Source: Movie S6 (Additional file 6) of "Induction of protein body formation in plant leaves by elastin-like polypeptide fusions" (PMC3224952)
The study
The authors express fluorescent proteins, with or without an elastin-like polypeptide (ELP) tag, in tobacco-family leaves by infiltrating them with Agrobacterium. They target the proteins to different cell compartments and examine how much accumulates and where it is located.

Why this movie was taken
It is one of several untreated time-lapse films of Nicotiana benthamiana leaf epidermal cells expressing pPGEK, a GFP-ELP fusion with a secretory signal peptide and a KDEL endoplasmic reticulum retention signal. Green is GFP fluorescence, so it reports the fusion protein only; the authors call the bright round structures protein bodies. Cell walls, nuclei and actin are not labelled. Single confocal panel covering numerous neighbouring cells. Scale bar 10 µm. No clock is printed. The caption gives 150 frames over 6 min 11 s (about 2.5 s apart), but this file has 127 frames, so its exact time span is unsure.

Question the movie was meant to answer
How do the GFP-labelled bodies behave over time, and how does this compare between neighbouring cells?

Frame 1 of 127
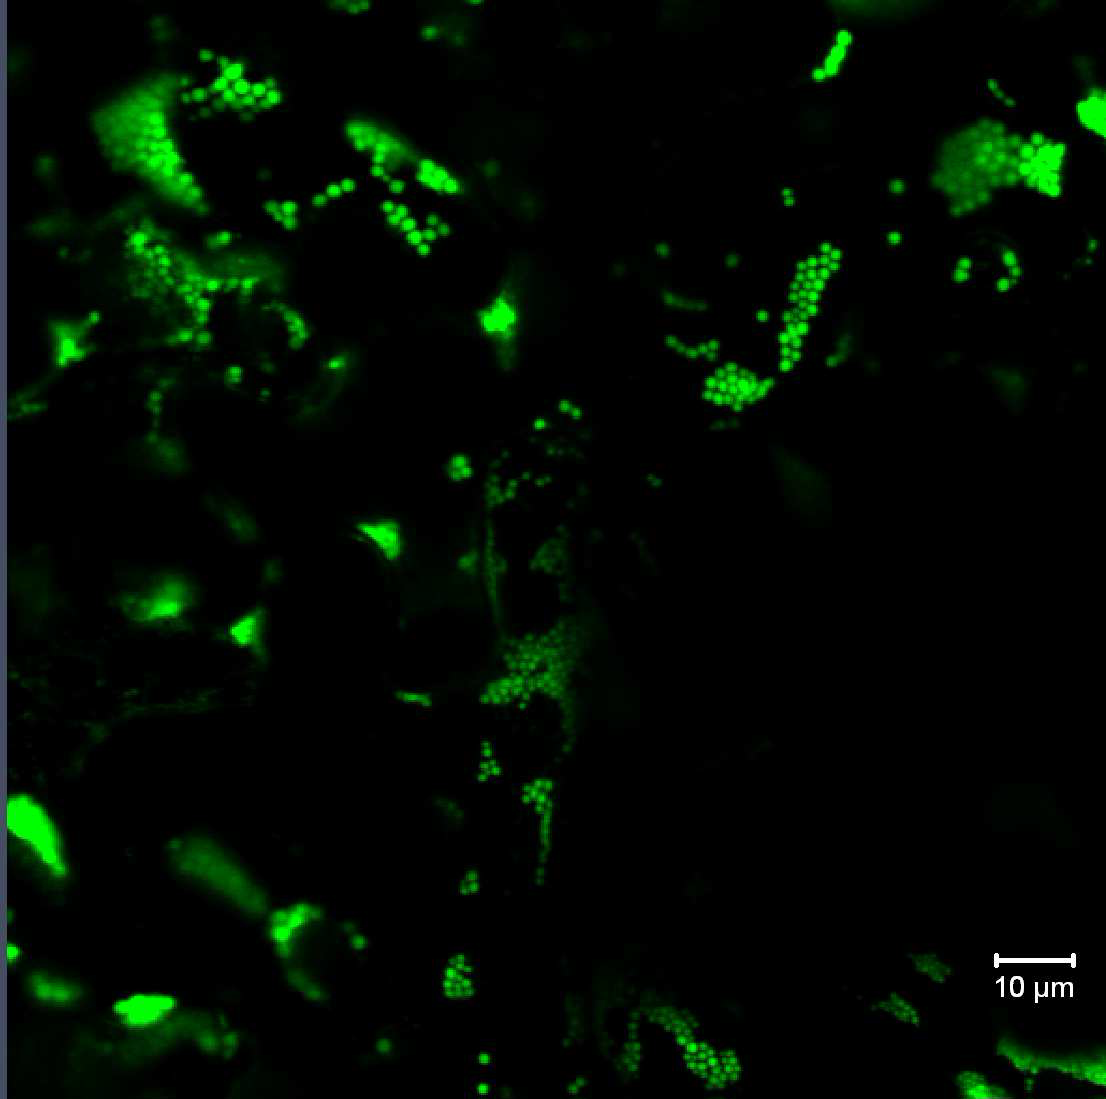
These are leaf epidermal cells that have been made to load their endoplasmic reticulum with a foreign protein. In such cells a large central vacuole normally presses the cytoplasm into a thin peripheral layer and a few strands, and myosin walking on actin drives ER and organelles through it. The signal peptide sends GFP-ELP into the ER, and KDEL returns escaped molecules there. ELP chains tend to self-associate when concentrated, so the fusion probably condenses inside the ER into the protein bodies. The movie asks whether these bodies travel, and whether neighbouring cells move them alike.

Here the fusion is already packed largely into round bodies, roughly 1–2 µm across. They crowd into rafts or line up in short files, as expected if they share narrow cytoplasmic pockets beside dark, probably vacuolar, space. They stay distinct even when tightly packed. Toward the middle, a dimmer population of smaller bodies lies along a thin strand and in a loose cluster, while brighter groups nearby hold larger ones. This suggests that cells differ in how much fusion they have accumulated, as is common after Agrobacterium infiltration, although focal depth also affects brightness and unlabelled walls leave cell boundaries uncertain. Motion cannot be judged yet.

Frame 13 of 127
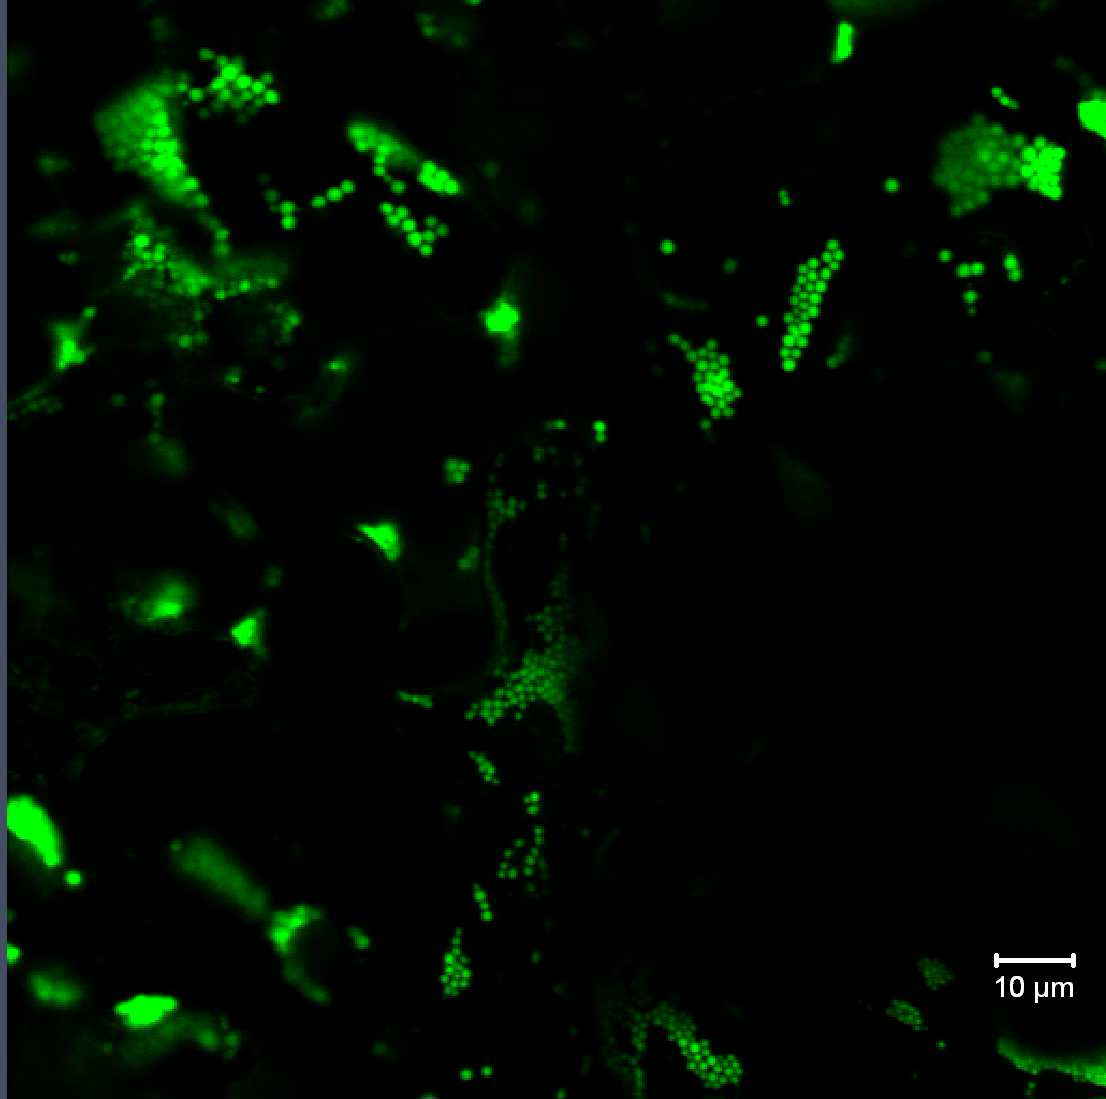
The cytoplasm is carrying some protein bodies while leaving others nearby almost still, so transport is local and the tissue as a whole is not drifting. In the dim central population, a small group travels several micrometres toward the larger loose cluster and joins its edge over roughly half a minute. Below it, a clump with a tail opens into scattered bodies. Much faster, a few dim bodies run in file past the left flank of the bright raft to the upper right, the last of them covering about 12 µm in 5 s. Directed movement at such different speeds fits actin-myosin streaming better than diffusion, although actin is unlabelled.

The raft itself pivots and lengthens, drawing in line with a short file beside it, while the columnar raft a few micrometres away keeps almost the same packing. The two may lie in different cells, or in differently driven cytoplasm of one cell. Many bright upper-left groups also barely move.

The bodies shuffle past one another without visibly merging, so each behaves as a separate, stable cargo.

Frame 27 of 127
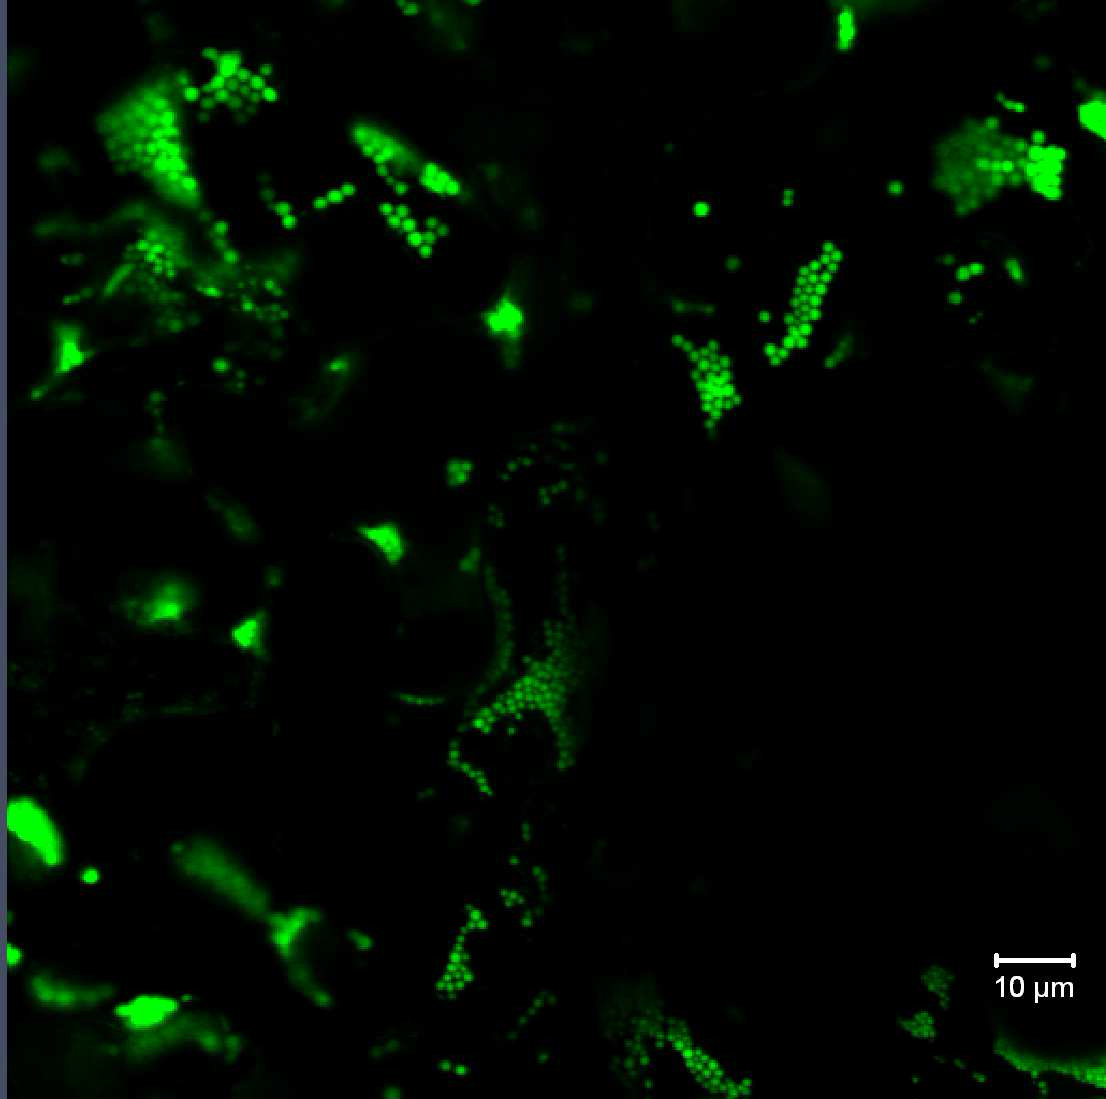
The same cytoplasm can alternate between moving and resting, because the raft that pivoted earlier now holds nearly the same outline. Its columnar neighbour stays packed except at its lower end, where a few bodies swing out, and a single body nearby travels about 6 µm.

Along the resting raft's flank, a loose file of about four bodies runs past in the same sense as before, covering roughly 20 µm in under 10 s, or about 3 µm/s if they keep their order. In the dim central population, the upper cluster slides down the thin strand toward the large cluster, covering roughly 10 µm at only a few tenths of a micrometre per second. Golgi stacks in tobacco leaf cells average about 0.7–1 µm/s (PMC8514473), so being bulky does not by itself make these bodies slow; how strongly each strip of cytoplasm is driven probably matters more. Below, a short file bends into an arc joining the large cluster, probably following cytoplasm around a vacuole.

At upper left, small bodies reshuffle continually and some smear into streaks, while the large wedge and the files above them hardly change. Such different behaviour within micrometres suggests separate cells or separately driven cytoplasmic lanes; without labelled walls, this movie cannot say which.

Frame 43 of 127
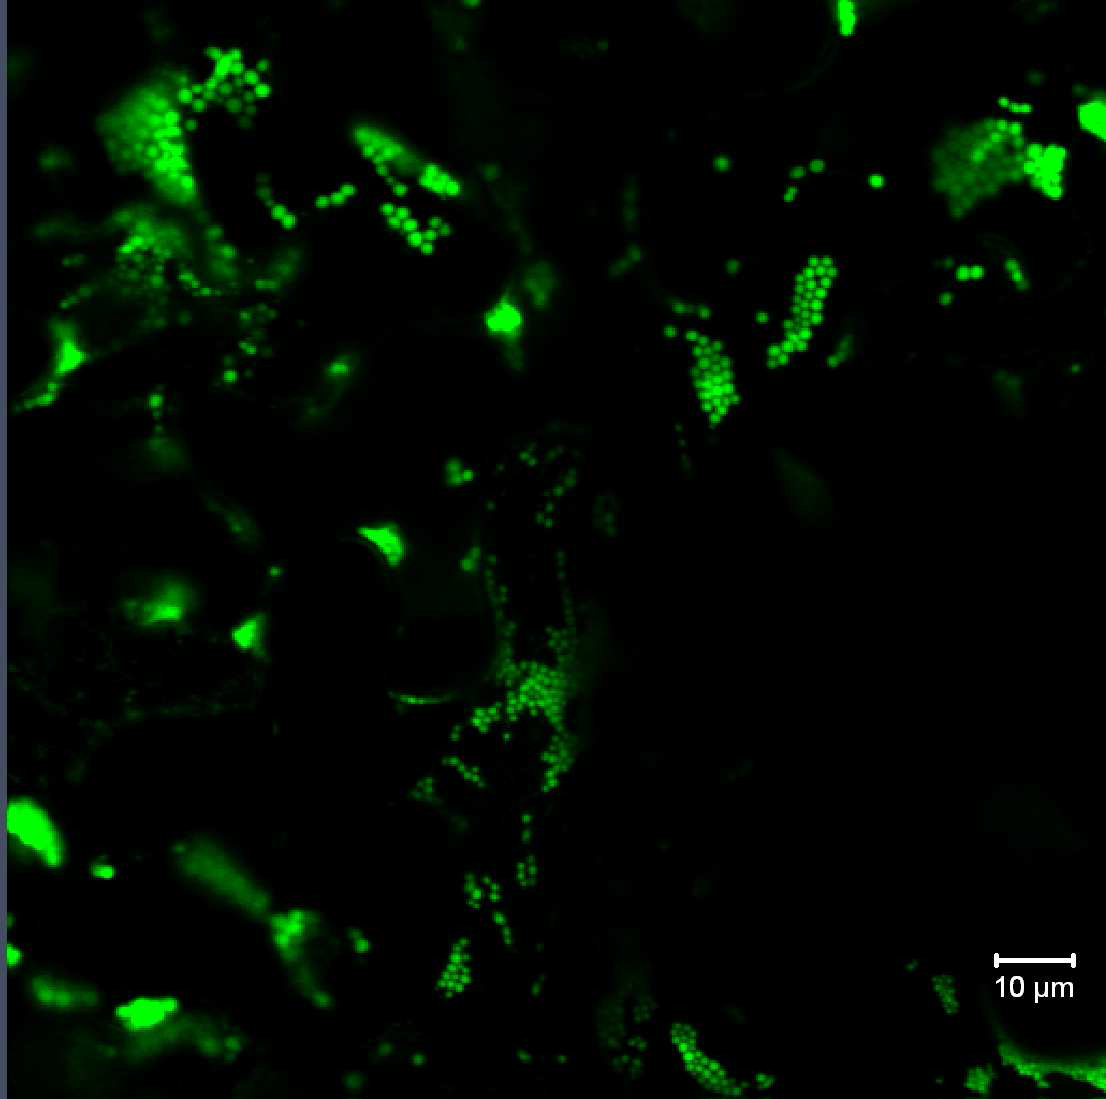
The cytoplasm runs separate transport lanes within a few micrometres of each other, and they carry cargo in opposite directions. A compact group of protein bodies rises into focus below the lower bright raft, passes its left flank and continues beyond, covering about 11 µm in 5 s, slightly over 2 µm/s, then slows to well under 1 µm/s and stalls ahead of the raft. A second, looser load follows the same flank some 15 s later and catches up with it. Meanwhile a dim file passes the bright mass in the upper middle and heads down into the central population, the other way. Separate, opposed lanes are what myosin moving along polarised actin bundles would produce, though actin is unlabelled.

Both rafts are being repacked rather than carried away. The columnar one shortens into more regular rows, and in the large upper-right group a row of bodies shifts toward the edge over a dimmer layer. Bodies pressed together by flow and confined in thin cytoplasm would do this without needing to adhere.

In the central population, the arm of the cluster breaks into small groups while its opposite limb thickens, so these assemblies are reversible. The upper-left files hardly move, again showing uneven motility across the tissue.

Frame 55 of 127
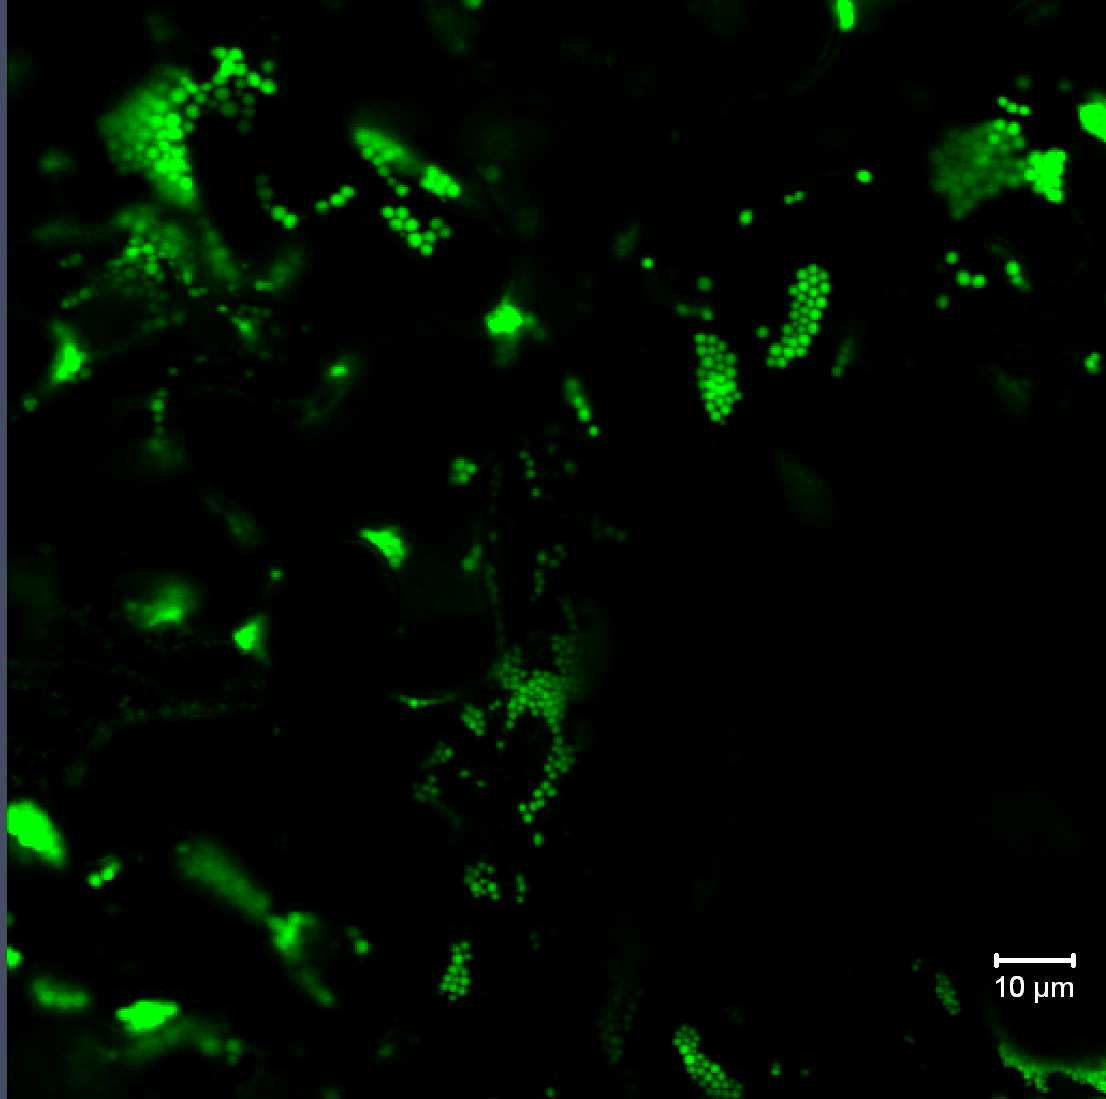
Actomyosin streaming probably keeps driving these neighbouring lanes of cytoplasm in opposite directions. A blurred load that had come in from beyond the bright mass in the upper middle slows beside it; a small part stays parked there, while the rest travels on toward the dim central population, covering roughly 12 µm at about half a micrometre per second. It draws out toward a single file, as expected if it enters a narrow strand. About 15 µm away, a short file climbs the flank of the lower raft the opposite way and catches up with the group stalled ahead, and a single body beside the raft then follows it for roughly 9 µm. All the loads seen on this flank so far move in one sense, so the lane keeps its direction while its traffic comes in pulses.

Both rafts hold position, so traffic can pass close by without dislodging them. In the central population, the cluster's lower limb stretches into a longer, curved file, probably along a strand, while the thin strand above loses bodies. The upper-left wedge barely changes, so motility remains uneven.

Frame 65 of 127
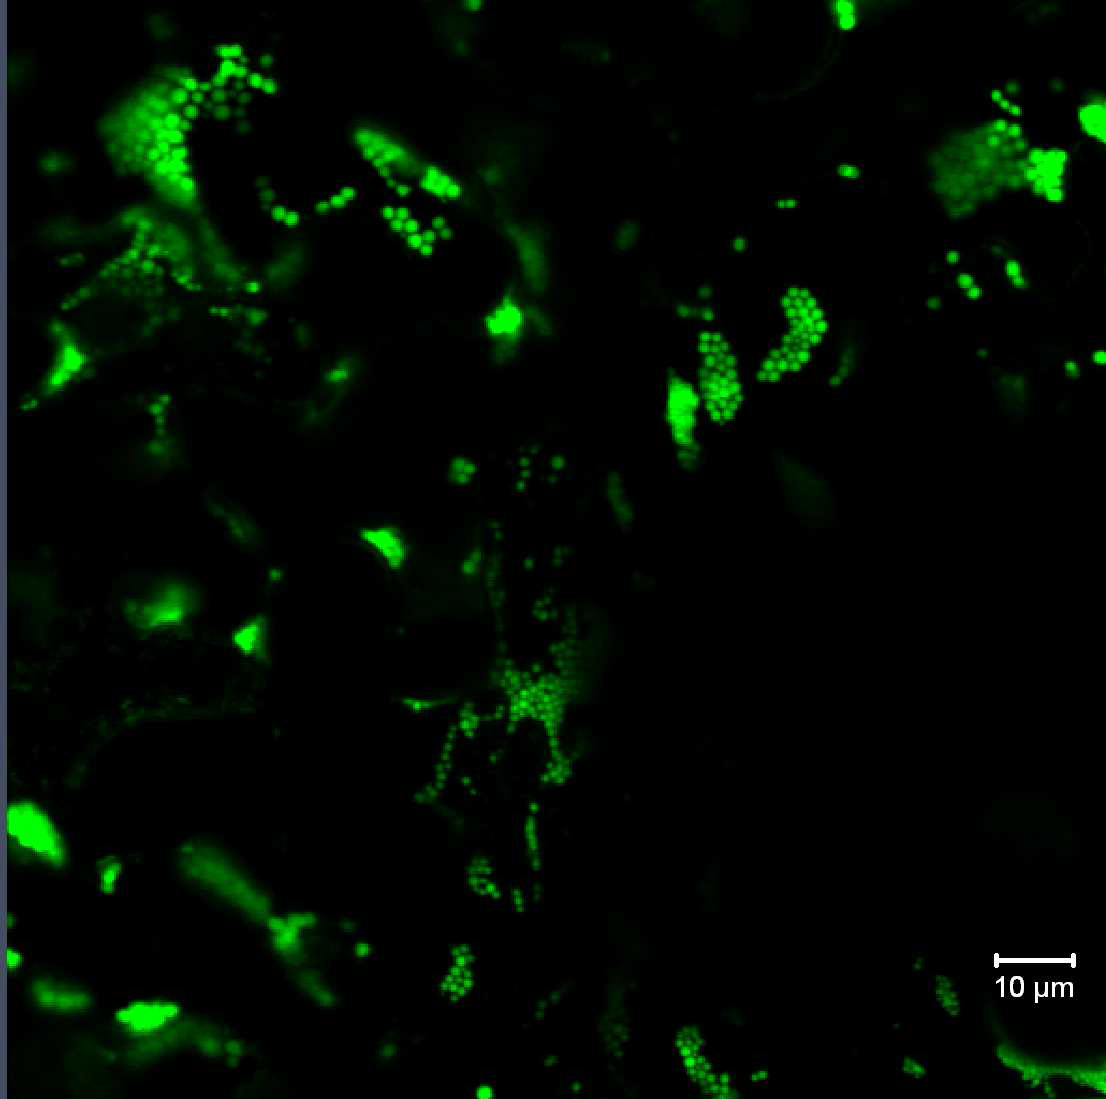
Cytoplasm beside the lower bright raft carries two loads of protein bodies in opposite senses, while the raft itself keeps its place and packing. The file that came past the upper-middle bright mass first hardly moves, then bunches, stretches out again and travels on, about 13 µm in all, dimming as it goes. Meanwhile a rounded group emerges below the raft, climbs about 6 µm and elongates along its flank. Their brightness changes probably reflect movement out of and into the focal plane, not loss or synthesis of fusion. The climbing group is the largest load yet on this flank and goes the same way as the earlier ones, so it is probably new cargo on the same track, not earlier cargo turning back. The changing shapes suggest the bodies travel as a deformable pack, moulded by the cytoplasm around them.

The upper raft bends into a crescent as its top end shifts down about 3 µm. In the central population, the curved lower limb breaks, leaving a short detached file, while scattered bodies on the other side line up, probably along a strand. The upper-left wedge and files stay put, so motility remains uneven.

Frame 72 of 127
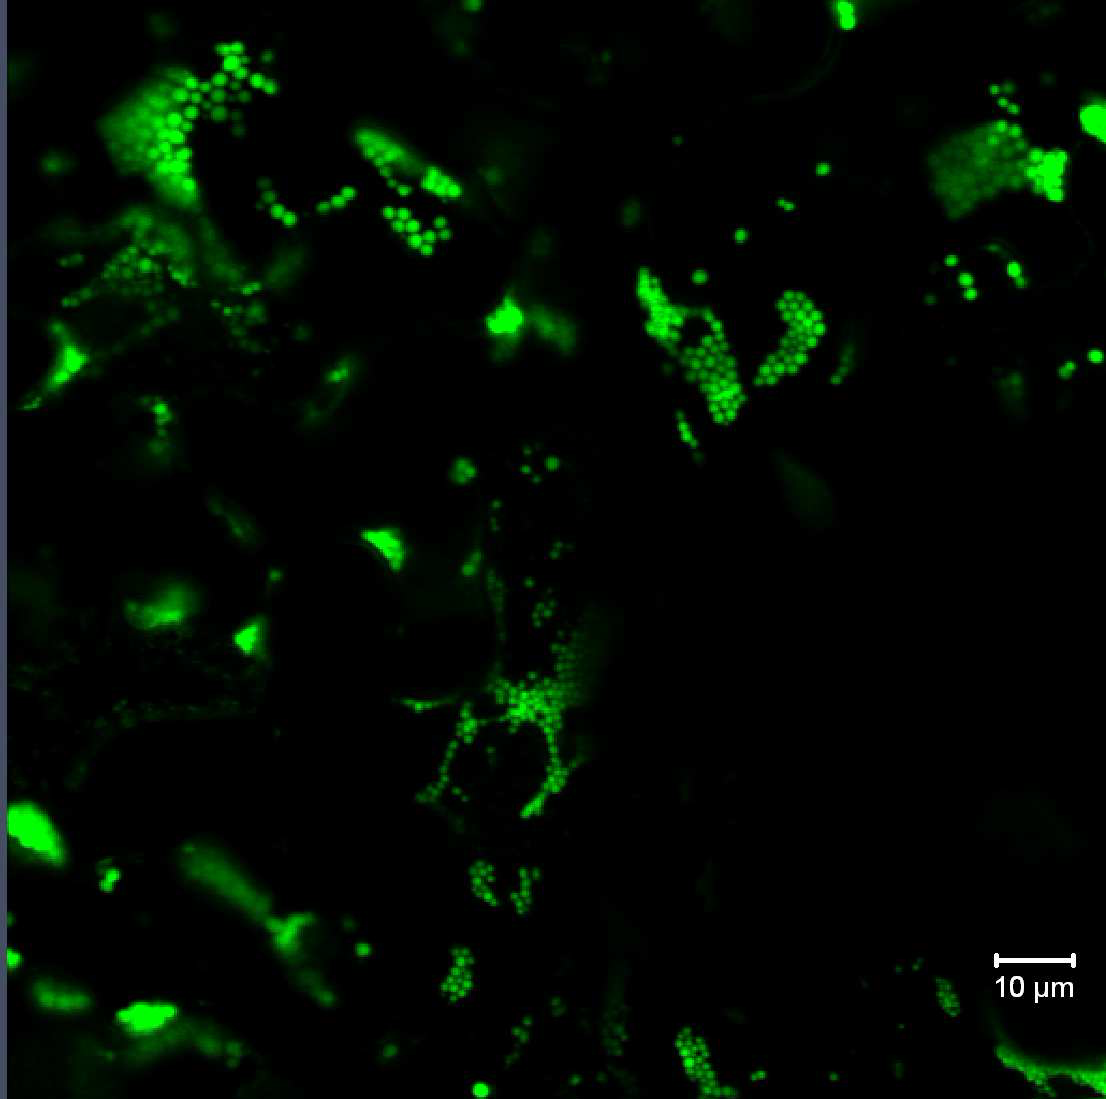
Actomyosin streaming probably drives the flank group about 13 µm further along the lower raft and past its upper end, near 0.8 µm/s. This time the raft does not stay intact. Its upper end draws out to meet a short file of bodies that has rested just above it, and the group touches that file too. Lower down, bodies fill the space between group and raft, so the two enclose a dark gap a few micrometres wide, while the raft's lower end stays put. The group then stretches ahead and leaves a few bodies behind, as expected if drag and drive differ across one pack. Traffic does not always pass a raft without disturbing it: here the two probably share continuous cytoplasm, so bodies may be exchanged, though they stay distinct.

The outgoing file fades, probably leaving the focal plane. A blurred load slides beside the upper-middle bright mass within seconds, then stalls, just as the previous load slowed there, again showing stop-and-go transport.

In the central population, the detached file moves on into a compact cluster, while the broken limb grows again into a curve, probably along a vacuole edge. The upper-left wedge and files hardly move.

